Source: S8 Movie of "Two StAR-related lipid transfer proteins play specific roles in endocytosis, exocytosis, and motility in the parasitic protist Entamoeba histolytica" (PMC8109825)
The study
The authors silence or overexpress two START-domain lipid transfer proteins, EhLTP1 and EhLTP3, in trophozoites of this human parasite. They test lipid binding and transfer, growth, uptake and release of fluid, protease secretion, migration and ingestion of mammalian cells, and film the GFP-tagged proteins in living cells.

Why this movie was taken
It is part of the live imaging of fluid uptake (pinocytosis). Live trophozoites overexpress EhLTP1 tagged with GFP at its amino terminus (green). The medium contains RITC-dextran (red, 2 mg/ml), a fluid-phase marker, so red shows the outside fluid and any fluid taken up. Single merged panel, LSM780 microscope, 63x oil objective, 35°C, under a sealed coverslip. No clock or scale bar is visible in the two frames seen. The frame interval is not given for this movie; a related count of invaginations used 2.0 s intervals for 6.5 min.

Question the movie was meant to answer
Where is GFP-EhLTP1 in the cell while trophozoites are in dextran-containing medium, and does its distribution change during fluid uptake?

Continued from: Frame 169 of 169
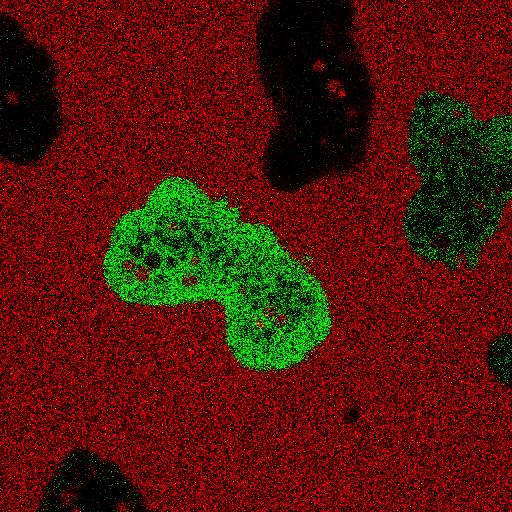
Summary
*Entamoeba histolytica* trophozoites move by pushing cytoplasm into competing surface outlets. They drink by folding plasma membrane around medium and pinching off pinosomes. No clock is visible, so times are frame numbers. In the brightest cell, smooth vacuole-poor bulges erupted and then filled with vacuole-rich endoplasm (frames 9, 68, 82, 165), as expected of pressure-driven blebs, while other ends stalled or withdrew. It thus repolarised repeatedly; the shared displacement at frame 10 was not migration. Margins often crumpled beside new or stalled fronts. The best uptake sequence is in the right neighbour, where a notch closed beside a new lobe and the pocket then moved inward (frames 69–82); the brightest cell's waist pocket is the next best (frames 49–72). Many other folds dwindled, reopened or smoothed away (frames 4–9, 55–60, 82–89, 145–158). Dextran compartments persisted through shape changes, as sealed pinosomes would. In the brightest cell, those in view rose from about three per frame in the first 24 frames to about eleven near the end, while dextran-free vacuoles fell from about fifty to about thirty-four. This suggests net uptake or gradual filling of older vacuoles, although focal changes contribute. GFP-EhLTP1 stayed in the cytoplasm, flowing into each new front.

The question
The movie answers largely. GFP-EhLTP1 is diffuse in the cytoplasm from frame 1 to frame 169 and is excluded from vacuole interiors. Its brighter rims and caps match vacuole-poor cytoplasm and become mottled when endoplasm enters. The paper's GFP-only control (S9 Movie) shows fronts at least as bright relative to the body (about 1.25 times, against 1.16 here), so they do not establish membrane recruitment. Averaged over about a thousand sightings of dextran compartments in the brightest cell, GFP rises from the lumen to the level of ordinary cytoplasm without a peak at the border. Nor was a narrow ring resolved during the closure at frames 70–73, on the waist pocket at frames 49–61, around the large reversible pocket before frame 137, or on the waist oval near frame 158. In the paper's EhLTP3 dextran movie (S7), cytoplasm bordering the cup is visibly brighter than the cell body, so a border that strong would probably have shown here. Strong, lasting recruitment therefore looks unlikely. Brief or weak recruitment cannot be excluded: the signal is noisy and overexpressed, there is no membrane marker, and only one plane is seen.

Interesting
1. Folds beside new, stalled or retracting fronts may supply membrane for pinocytosis, linking movement to drinking (frames 69–82, 105). Confidence is moderate to low, because many folds reopened. Fast volumetric imaging with a membrane dye, plus a dextran washout or a membrane-impermeant quencher, would distinguish sealed pinosomes from open folds.

2. Many vacuoles remain dextran-free beside labelled ones to the end (frames 1, 82, 137, 169). They may be older or separate compartments that new fluid reaches slowly. Confidence is high for the coexistence, low for their identity. Longer pulse-chase imaging with lysosomal and endosomal markers would test this; rhodamine is fairly insensitive to pH, so acid quenching is a less likely explanation.

3. The nearly GFP-negative cell also gains visible dextran compartments (frames 116, 137, 169), so bright GFP-EhLTP1 is not needed for apparent uptake. Confidence is moderate; endogenous EhLTP1 is presumably present. Per-cell dextran volume plotted against GFP level, compared with GFP-only and silenced cells, would test whether dose matters.

